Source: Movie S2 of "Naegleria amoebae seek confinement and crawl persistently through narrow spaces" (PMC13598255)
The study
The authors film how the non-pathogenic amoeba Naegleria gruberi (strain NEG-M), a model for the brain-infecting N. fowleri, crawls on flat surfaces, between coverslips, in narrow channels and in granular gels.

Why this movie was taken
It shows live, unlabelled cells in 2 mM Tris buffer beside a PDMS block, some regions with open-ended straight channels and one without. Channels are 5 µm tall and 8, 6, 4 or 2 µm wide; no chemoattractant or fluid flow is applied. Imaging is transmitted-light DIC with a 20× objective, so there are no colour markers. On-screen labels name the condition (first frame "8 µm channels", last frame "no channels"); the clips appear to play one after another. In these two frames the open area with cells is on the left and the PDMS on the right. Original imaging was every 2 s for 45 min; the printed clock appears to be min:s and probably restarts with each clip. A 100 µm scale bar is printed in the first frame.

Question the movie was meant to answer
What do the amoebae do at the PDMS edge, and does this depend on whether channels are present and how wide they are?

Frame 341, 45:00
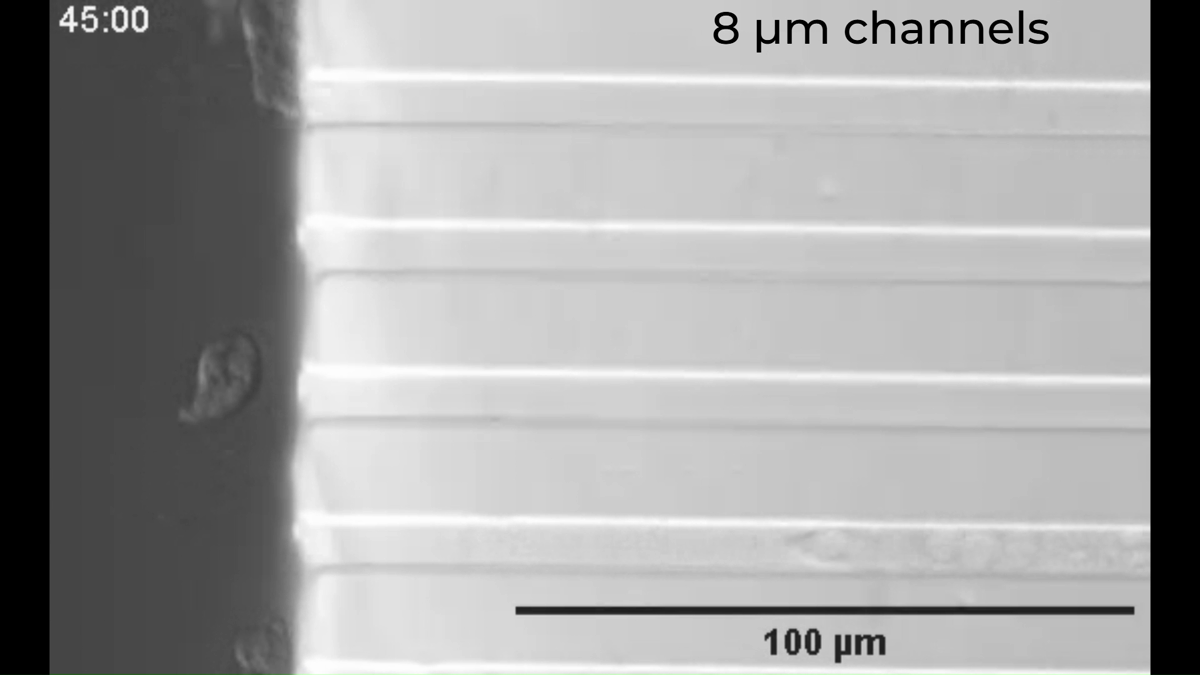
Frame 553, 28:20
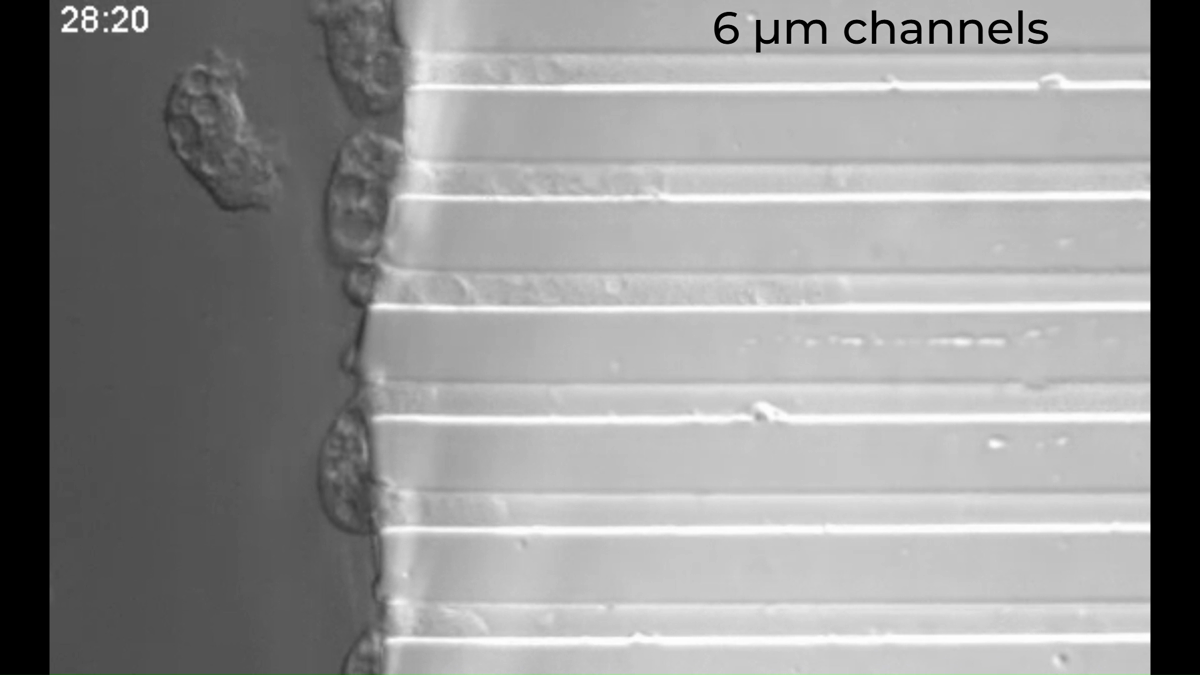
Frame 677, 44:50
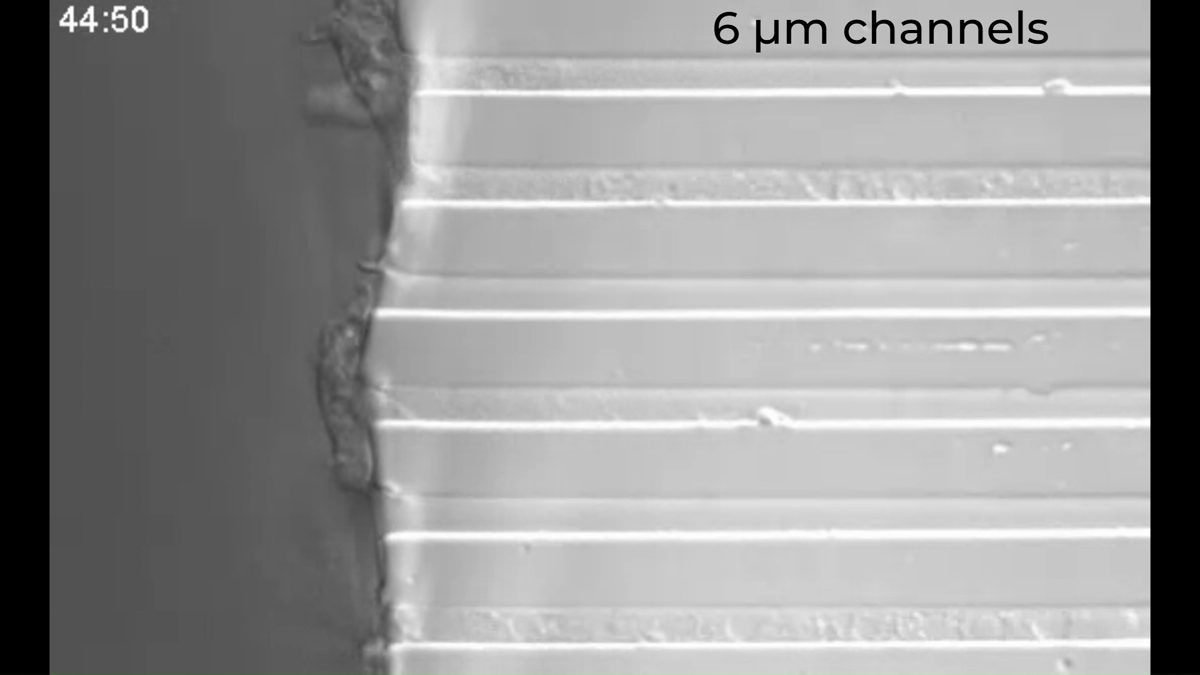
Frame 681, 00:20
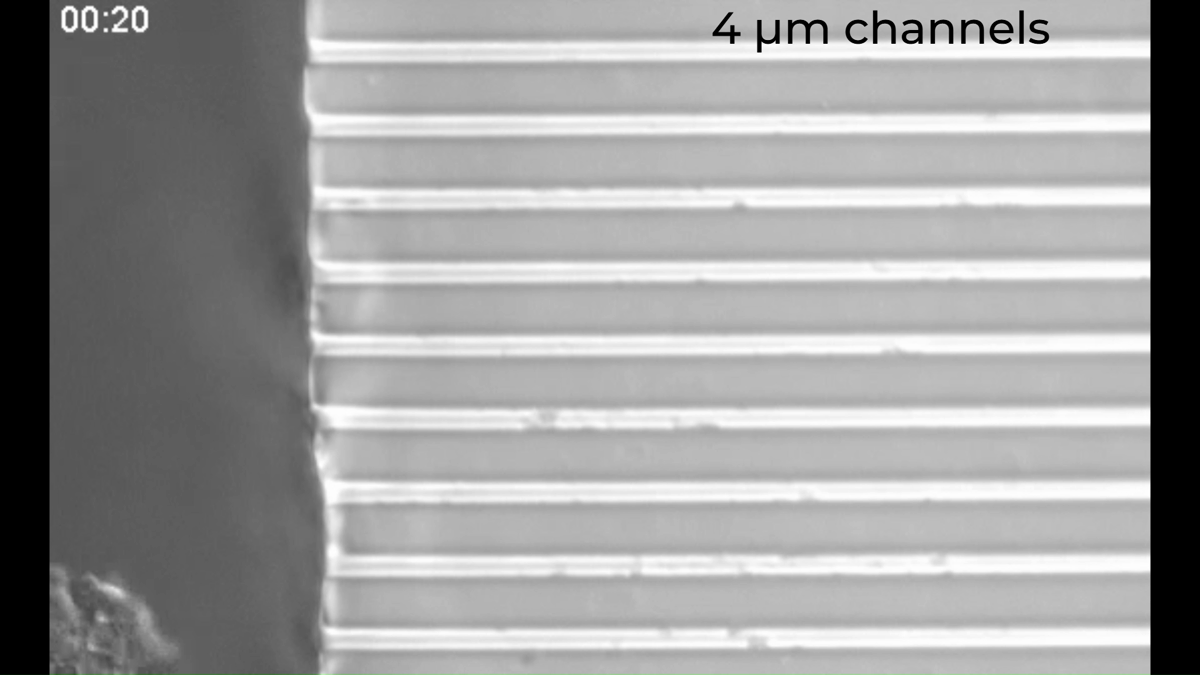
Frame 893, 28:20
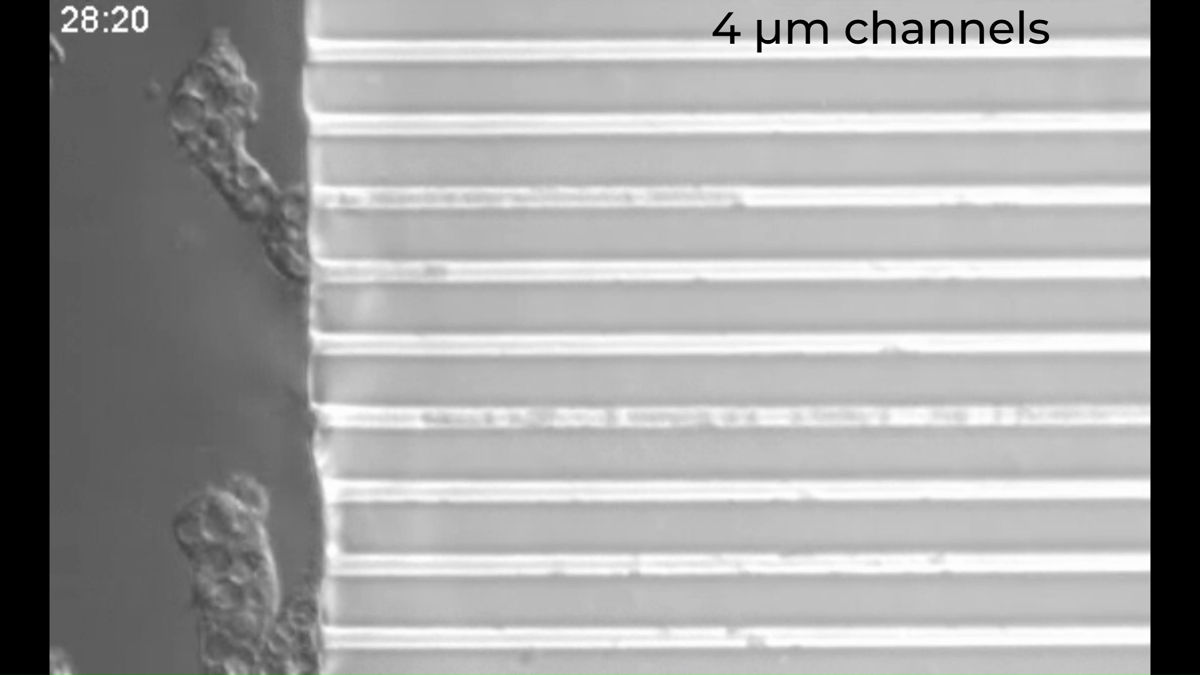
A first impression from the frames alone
Probes extend and withdraw with a recurring interval of about 6-8 minutes. In the top 6 µm channel the front peaks near 70 µm at about 31, 37 and 43 min and shortens after each peak. In the 4 µm clip, two channels show repeat peaks at about 14:20 and 22 min, and 17:40 and 24 min. Similar spacing at two widths suggests a slow relaxation cycle of extension, stalling and contraction, rather than random attempts. This is much slower than typical actin-wave or contractile-vacuole cycles. The number of cycles is small, and continuous identity of the cell at each mouth is not proven.

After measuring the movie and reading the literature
Amoeba probes repeat, without one shared rhythm
Amoebae at narrow channel mouths push long fingers in and pull them back several times, but the gaps range from about 2 to 9 minutes and the one regular-looking series passes through more than one cell, so a built-in 6-8 minute clock is not shown.

The test this claim needs, many cycles from single identified cells, cannot be made in this movie. What can be measured speaks against a shared 6-8 minute clock.

Naegleria held at channel mouths send a long arm in, pull it back, and often a new arm follows. In the top 6 µm channel the cited peaks at 31, 37 and 43 min are real, at 66, 71 and 64 µm. Three earlier probes complete a series of six, with intervals of 4.0-6.4 min and a mean of 5.4. The two cited 4 µm channels repeat after about 7.4 and 5.6 min. Across the clips, however, 10 of 30 intervals fall in 6-8 min: 4 of 8 at 6 µm, 2 of 10 at 4 µm (read by eye) and 4 of 12 at 2 µm. The range is 2.0-8.8 min.

The top 6 µm series is more regular than memoryless events (P=0.001), but a dead time of 3-4 min, plausible for extending and retracting an arm, removes this (P=0.075-0.35). It was also one of six channels, picked because it looked rhythmic. The mouth changes owner: the first cell moves an arm into channel 2 and enters it, and a different cell makes the second probe. Later, bodies overlap near 26 min and a newcomer touches at 30-31 min, so ownership within the cited stretch is uncertain. The reader's refutation condition, successive probes from different cells, is met for 1 of 5 pairs and undecided for others.

Why probes withdraw is untested. I first favoured competition between arms in neighbouring channels, because two examples look like it. Counting did not support it: a neighbour advanced after 7 of 13 withdrawals, with 6.7 expected by chance. A straddling 4 µm cell seems to cycle both arms about every 3 min by eye, but its two arms are no better correlated than unrelated channels. An apparent shortening of intervals at 2 µm also vanished with automatic peaks.

The source paper says cells probe one or more channels until they enter and plots the pooled protruding state. I found no timing of individual probes, though Fig. 3 itself could not be opened. Front competition is known in neutrophils, and stochastic pseudopod starts in Dictyostelium. What is left is a modest description: repeated probes with variable gaps.

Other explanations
1. Cell-intrinsic 6-8 min relaxation cycle (about 7%). For: 6 µm #1 is fairly regular; 6 µm automatic mean 5.9 min. Against: owner change; one persistent cell at 4 µm #3/#4 repeats about every 3 min; 20 of 30 intervals outside.
2. Cell-wide cycle of another period (about 8%). For: 1 cell at 4 µm #3/#4, both arms peaking near 19 and 22 min by eye. Against: zero-lag correlation only 0.17, maximum 0.36 among small lags and 0.46 at the largest negative lag; unrelated pairs reach 0.48-0.59. Synchrony is therefore not shown.
3. Competition between neighbouring channels ends each probe (about 7%). For: two visible examples, 6 µm #1 to #2 and 4 µm #7 falling as #6 becomes the entry channel. Against: in the 6 µm clip a neighbour gained at least 10 µm in the 2.4 min after 7 of 13 withdrawals, against 6.7 expected, p=0.54; neighbour velocity correlations are -0.20 to 0.07. Not a general rule here.
4. Imaging artefact (about 3%). Background steps and frozen codec frames exist, but cell texture visibly advances and retreats.

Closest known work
Nearest: PMC13598255 (source, opened). Same cells and the same probing; it times the pooled protruding state. What remains new is only the description of separate extend-withdraw probes and their variable gaps.
PMC10150694 (passages opened): neutrophil fronts at a bifurcation compete and one commits to retraction. Related idea; my count does not show general competition here.
PMC7725310 (passages opened): pseudopod START is stochastic; Dictyostelium mean interval 15.4 s. Different setting and much faster.
PMC7153896 (passages opened): quasi-periodic tumour-cell reversals on microlanes, stochastic reorientation time, hours.
PMC12687775 (preprint of the source, passages opened): no withdrawal timing found.
PMC12139777 (abstract seen, word search opened): Naegleria myosin 2 and contractile actin networks; makes contractile withdrawal plausible only.
PMC7265309 (abstract only): dendritic cells retract losing protrusions.

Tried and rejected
Came out against my readings: neighbour competition (7 of 13 versus 6.7 by chance); antiphase of neighbouring 6 µm fronts; same-cell synchrony of 4 µm #3/#4; shorter intervals in narrower channels (hand-picked 2.8 min versus automatic 5.1 min at 2 µm). Failed trackers: checks, and the 4 µm part of a check. Peaks near 31 min in 6 µm #1, #2 and #6 were not pursued; one event. Not run: 2 s sampling, isolated cells, inhibitors.

